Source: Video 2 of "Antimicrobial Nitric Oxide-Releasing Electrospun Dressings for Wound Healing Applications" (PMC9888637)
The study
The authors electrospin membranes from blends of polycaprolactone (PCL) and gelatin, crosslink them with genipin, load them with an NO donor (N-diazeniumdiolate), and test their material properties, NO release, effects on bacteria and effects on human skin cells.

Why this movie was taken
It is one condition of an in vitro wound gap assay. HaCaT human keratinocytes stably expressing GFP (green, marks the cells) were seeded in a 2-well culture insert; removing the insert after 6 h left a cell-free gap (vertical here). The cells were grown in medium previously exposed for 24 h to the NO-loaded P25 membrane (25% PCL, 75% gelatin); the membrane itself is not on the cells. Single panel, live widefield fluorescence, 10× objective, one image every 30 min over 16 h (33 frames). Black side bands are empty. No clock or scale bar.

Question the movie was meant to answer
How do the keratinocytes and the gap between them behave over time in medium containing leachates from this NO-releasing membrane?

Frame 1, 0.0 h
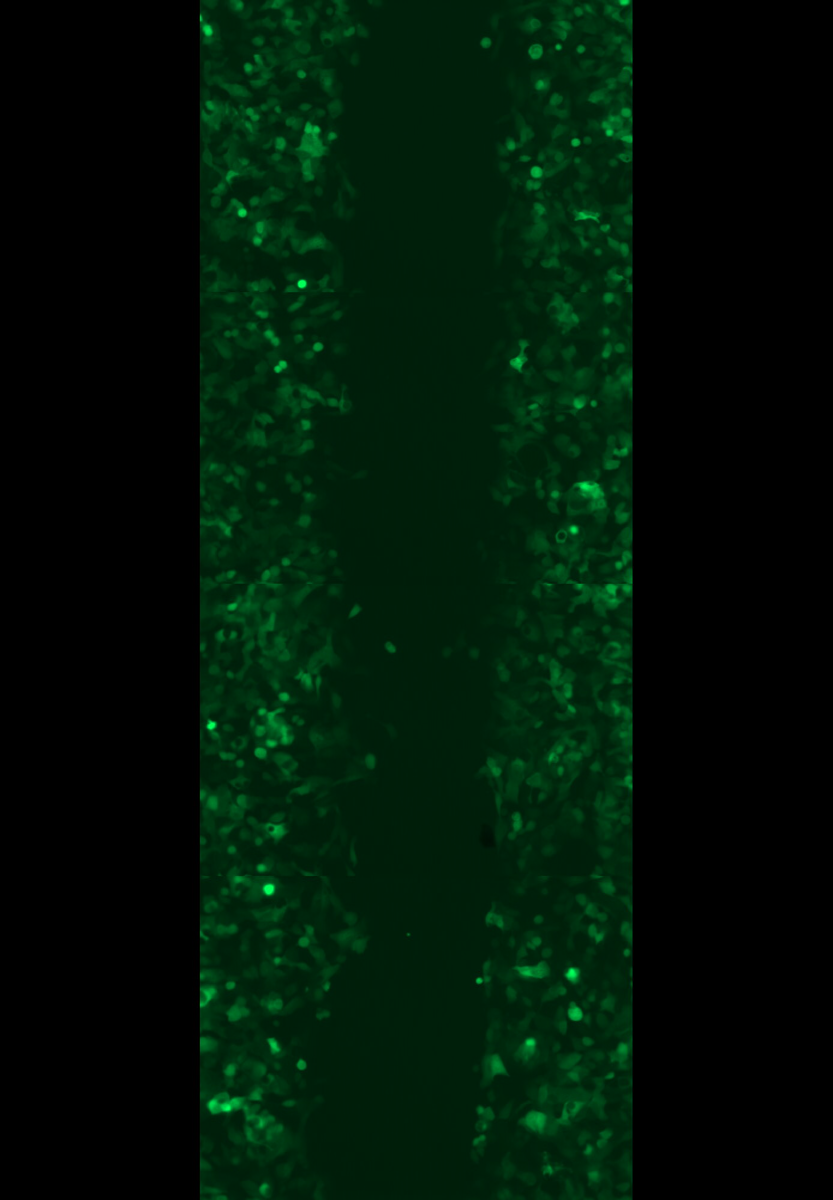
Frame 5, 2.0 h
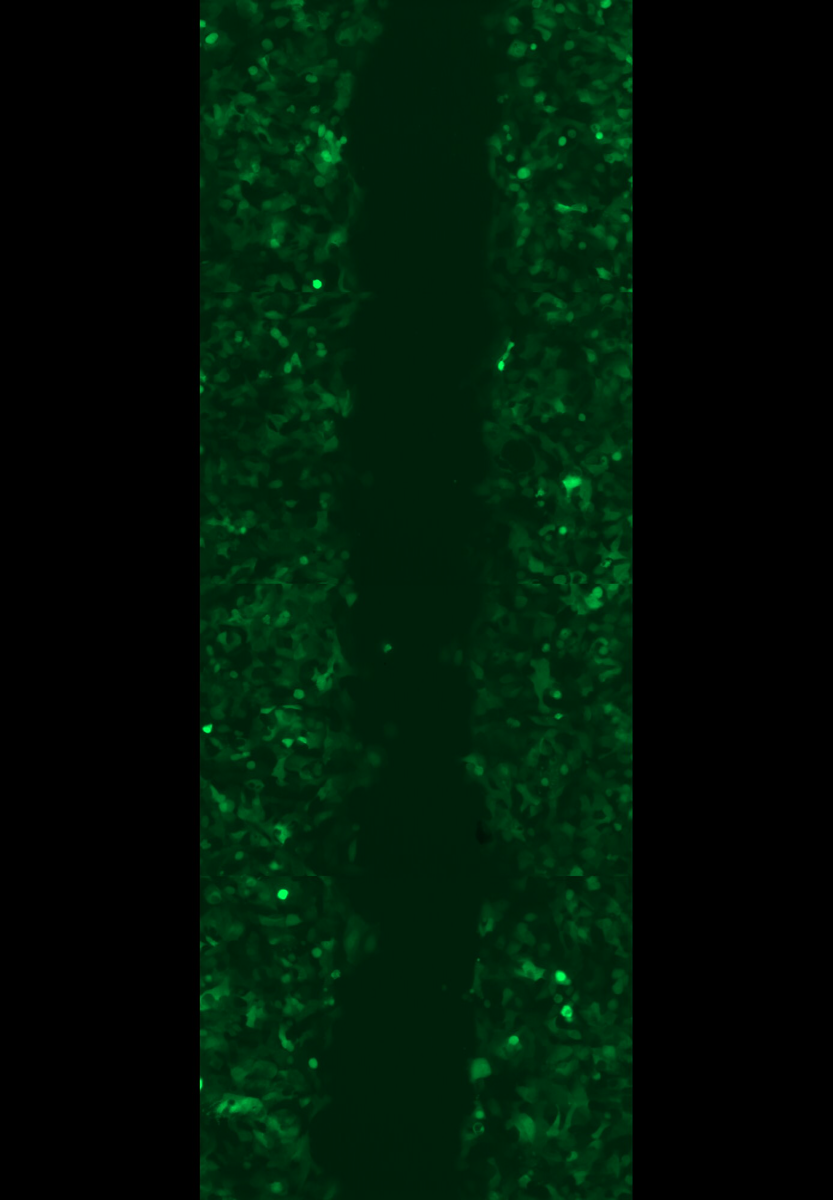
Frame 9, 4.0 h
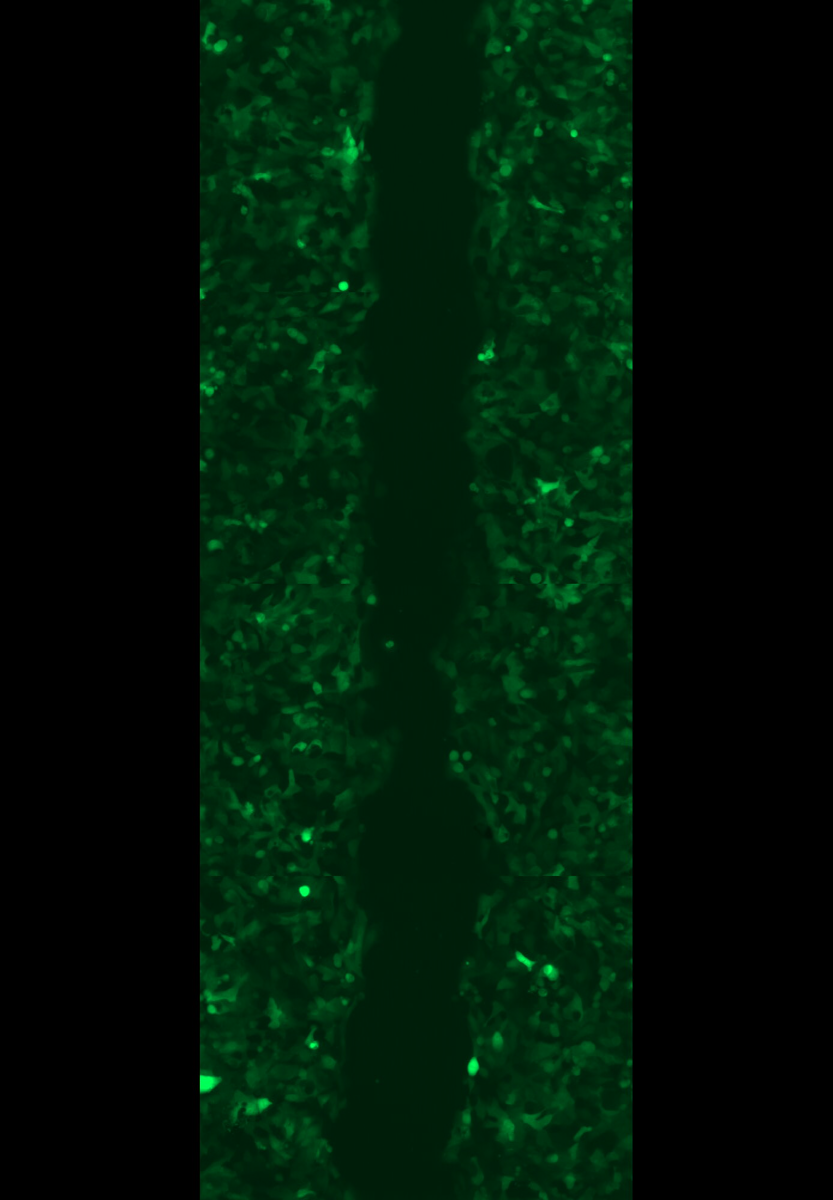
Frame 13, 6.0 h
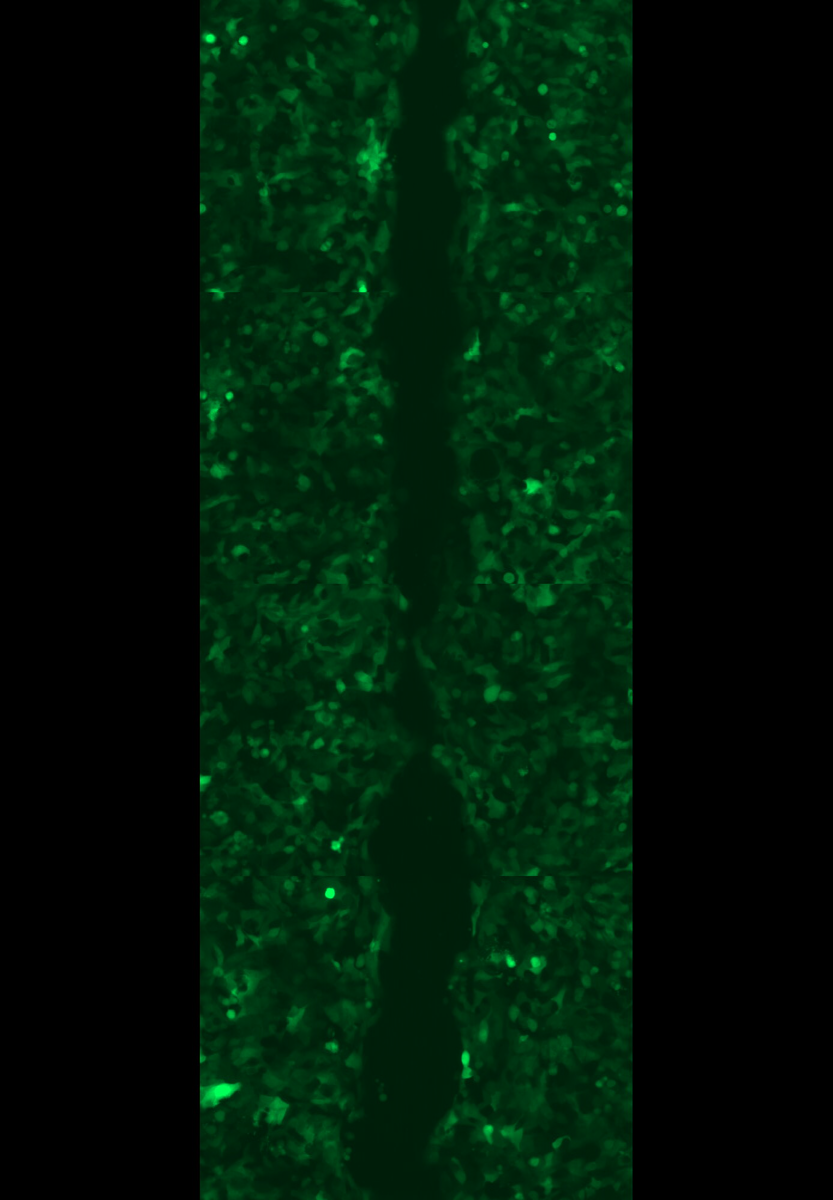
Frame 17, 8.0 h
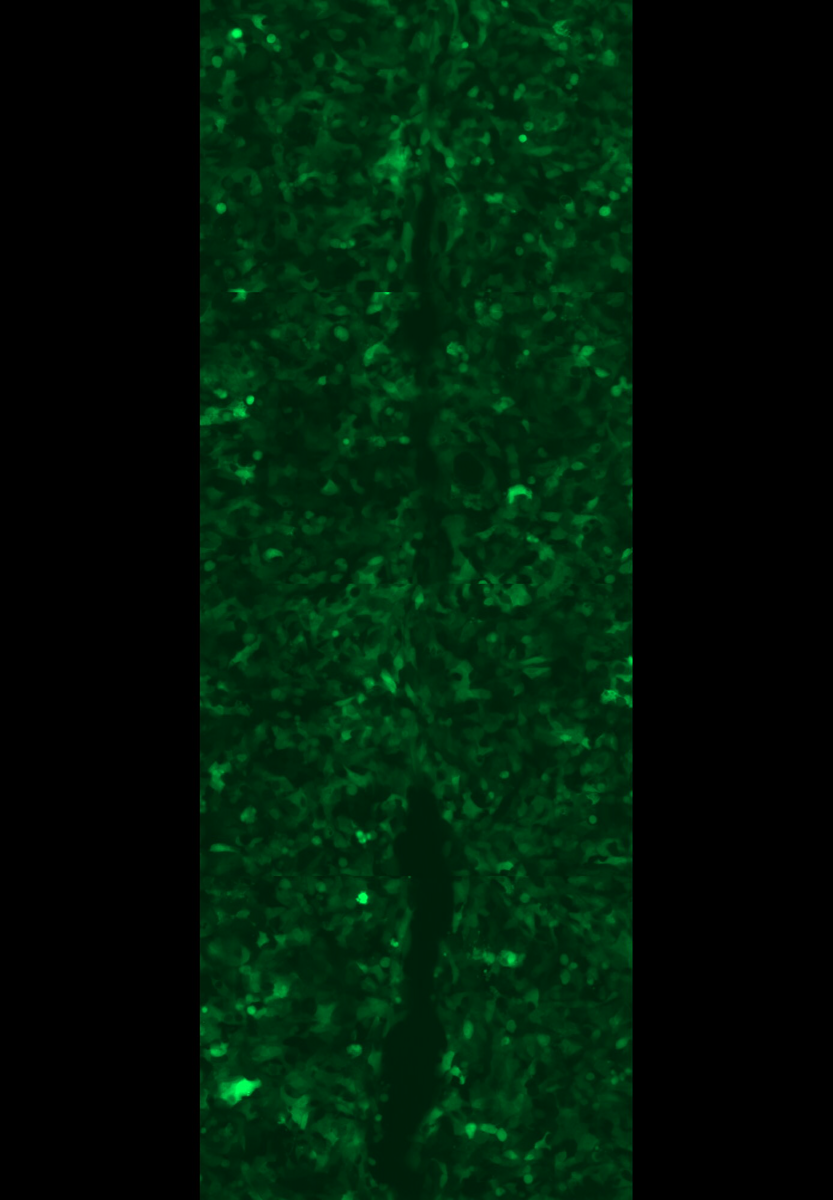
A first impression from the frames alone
A leading lobe stalls for about three hours while the cells behind it keep coming, then the front moves again. Seen: the dim, broad cells at the lobe tip advance slightly to about 1.5 h, then hold almost the same position until about 4.5 h. Over that time a bright round cell several rows back keeps moving toward them, and the front cells change from broad lobes to thin spindles lying along the margin. The hollow below the lobe fills in. From about 5 h the whole, now smoother, edge advances again. Established: leader protrusions and contractile actin cables can alternate at epithelial margins, and cables favour convex lobes pausing while concave stretches catch up. Inference: part of the lower gap's slow phase may be an edge changing from protrusive to cable-bounded, with followers compressing the front row, rather than uniformly weak migration. A front that is overtaken from behind does not fit pure pulling by leaders.

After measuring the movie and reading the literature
A bulging skin-cell front waits for its neighbours
One bulge at the edge of a closing sheet of human skin cells stood still for about three hours while the cells behind it moved up and neighbouring stretches caught up; it then advanced with the flattened edge, behaviour already described for bulging edges in another epithelial cell type.

What was not tested comes first. No actin, myosin or force readout exists in this movie, and the untreated control could not be opened. The mechanism and any leachate effect are therefore untested.

The observation is real, at one lobe in one movie. On the left sheet, in the lower gap, two dim, broad keratinocytes form a lobe ahead of its neighbours. Its edge advances about 10 px in 1.5 h, stays within 5 px until 4.5 h, then moves about 5 px per frame, near 20 µm/h (scale from the Fig. 11 bar). Meanwhile the hollow below gains 21 px, the stretch above 18 px and the left edge a median of 27 px. Twelve of 12 bright cells tracked behind and around the lobe advance 22-42 px. The one traceable cell directly behind it closes from 65 to 24 px from the edge; among 38 cells elsewhere the median change was 4.5 px and the largest 33 px. The two front cells become spindles along the margin and move on again. Repeats, drift, seam and thresholds do not explain it, although a very faint lamella cannot be excluded.

Is it a rule? Only weakly here. It is the slowest of 265 edge blocks in six movies, but the next two are at stretches that do not bulge, and only one of the six slowest blocks bulges. No other movie opened (0 of 5) shows a full halt of a lobe; two show a slowed one. Blocks that are ahead tend to advance less (r = -0.20, p = 0.002), but without this movie the trend is marginal (r = -0.13, p = 0.04) and is negative on 7 of 11 sides. Three of eight strongly bulging blocks were not clearly slow.

The likeliest reading is that a bulging edge waits for its neighbours, as reported almost word for word in MDCK sheets (PMC4510701). A local fault in two front cells remains a serious rival. A contractile cable is possible, but that study finds cables weaker at protruding tips. Closing up behind the front is seen; compression is inferred, because followers are no faster than elsewhere and a stopped front alone would produce it. That followers move without pull from the front is not shown, since neighbouring fronts kept moving. Follower selection of leaders is published, including in HaCaT (PMC6110746).

The source paper reports only gap closure, with no difference from control; neither Fig. 11 nor the supplement shows this event. What is left is a well-measured keratinocyte example of known behaviour.

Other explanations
Not all are exclusive.
1. Switch from protrusion to a contractile cable at the lobe: about 30%. For: two front cells turn along a smoother margin. Against: cables are reported weaker at protruding tips (PMC4510701); no label.
2. Followers compressing the front row: closing up is seen, compressive force about 30% and untested. Against: followers are no faster than elsewhere, so the closing up can simply follow from a stopped front.
3. Local cause in these two front cells (poor adhesion, over-spreading, substrate patch): about 30%. For: 1 site only; non-bulging stretches also stall. Against: the same two cells move normally from about 4.5-5 h.
4. Unseen lamella or focus: about 7%. Against: thresholds agree and the cell bodies stop too. For: clipped background.
5. Seam or segmentation: about 3%; the halt is visible in plain crops.
6. NO-membrane leachate: below 5% and untested here; the paper reports no closure difference from control.

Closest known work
Nearest: PMC4510701 (opened). In MDCK gaps, protruding edges are slower and 'prominent positive regions remained on halt until neighbouring negative regions reached up to the same level and only then did the edge advance'; it also describes cable forces resisting a leader cell in a wound assay. Same: lobe halt, neighbour catch-up, restart. Differs: MDCK and shaped gaps. What is left here: a HaCaT example at one spontaneous lobe, with follower tracks and reorientation of two front cells.

PMC12527913 (opened): convex edges crawl, concave edges use purse-string movement; concerns ER organisation in MDCK and mouse embryonic epidermis.

PMC6110746 (opened): followers mechanically select leaders, also in HaCaT. Same: followers are not passive. Differs: pull before leader emergence; no stall in the passages read.

PMC5990758 (not opened, abstract): backward-propagating velocity waves in monolayers.

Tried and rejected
Correction to my first version: 4, not 3, of the 8 strongly bulging blocks are in the main movie, and the simple permutation p was too optimistic. A connected-region edge finder gave false stalls at notches of dim cells; an outward search replaced it but still caught debris, so blocks with jumps, blocks near seams and the left edge of si_004 were dropped. The apparent stall in si_007 left y 880-915 is a bright particle or cell in the gap. Lobe-median retreat (378 to 373 px) is not claimed as retraction because the tip percentile does not retreat. The main lobe at y 740-775 is slow but was nearing the opposite sheet, so it is not counted as a repeat. Two scripts failed in part or wholly and were replaced. Opening the control failed.

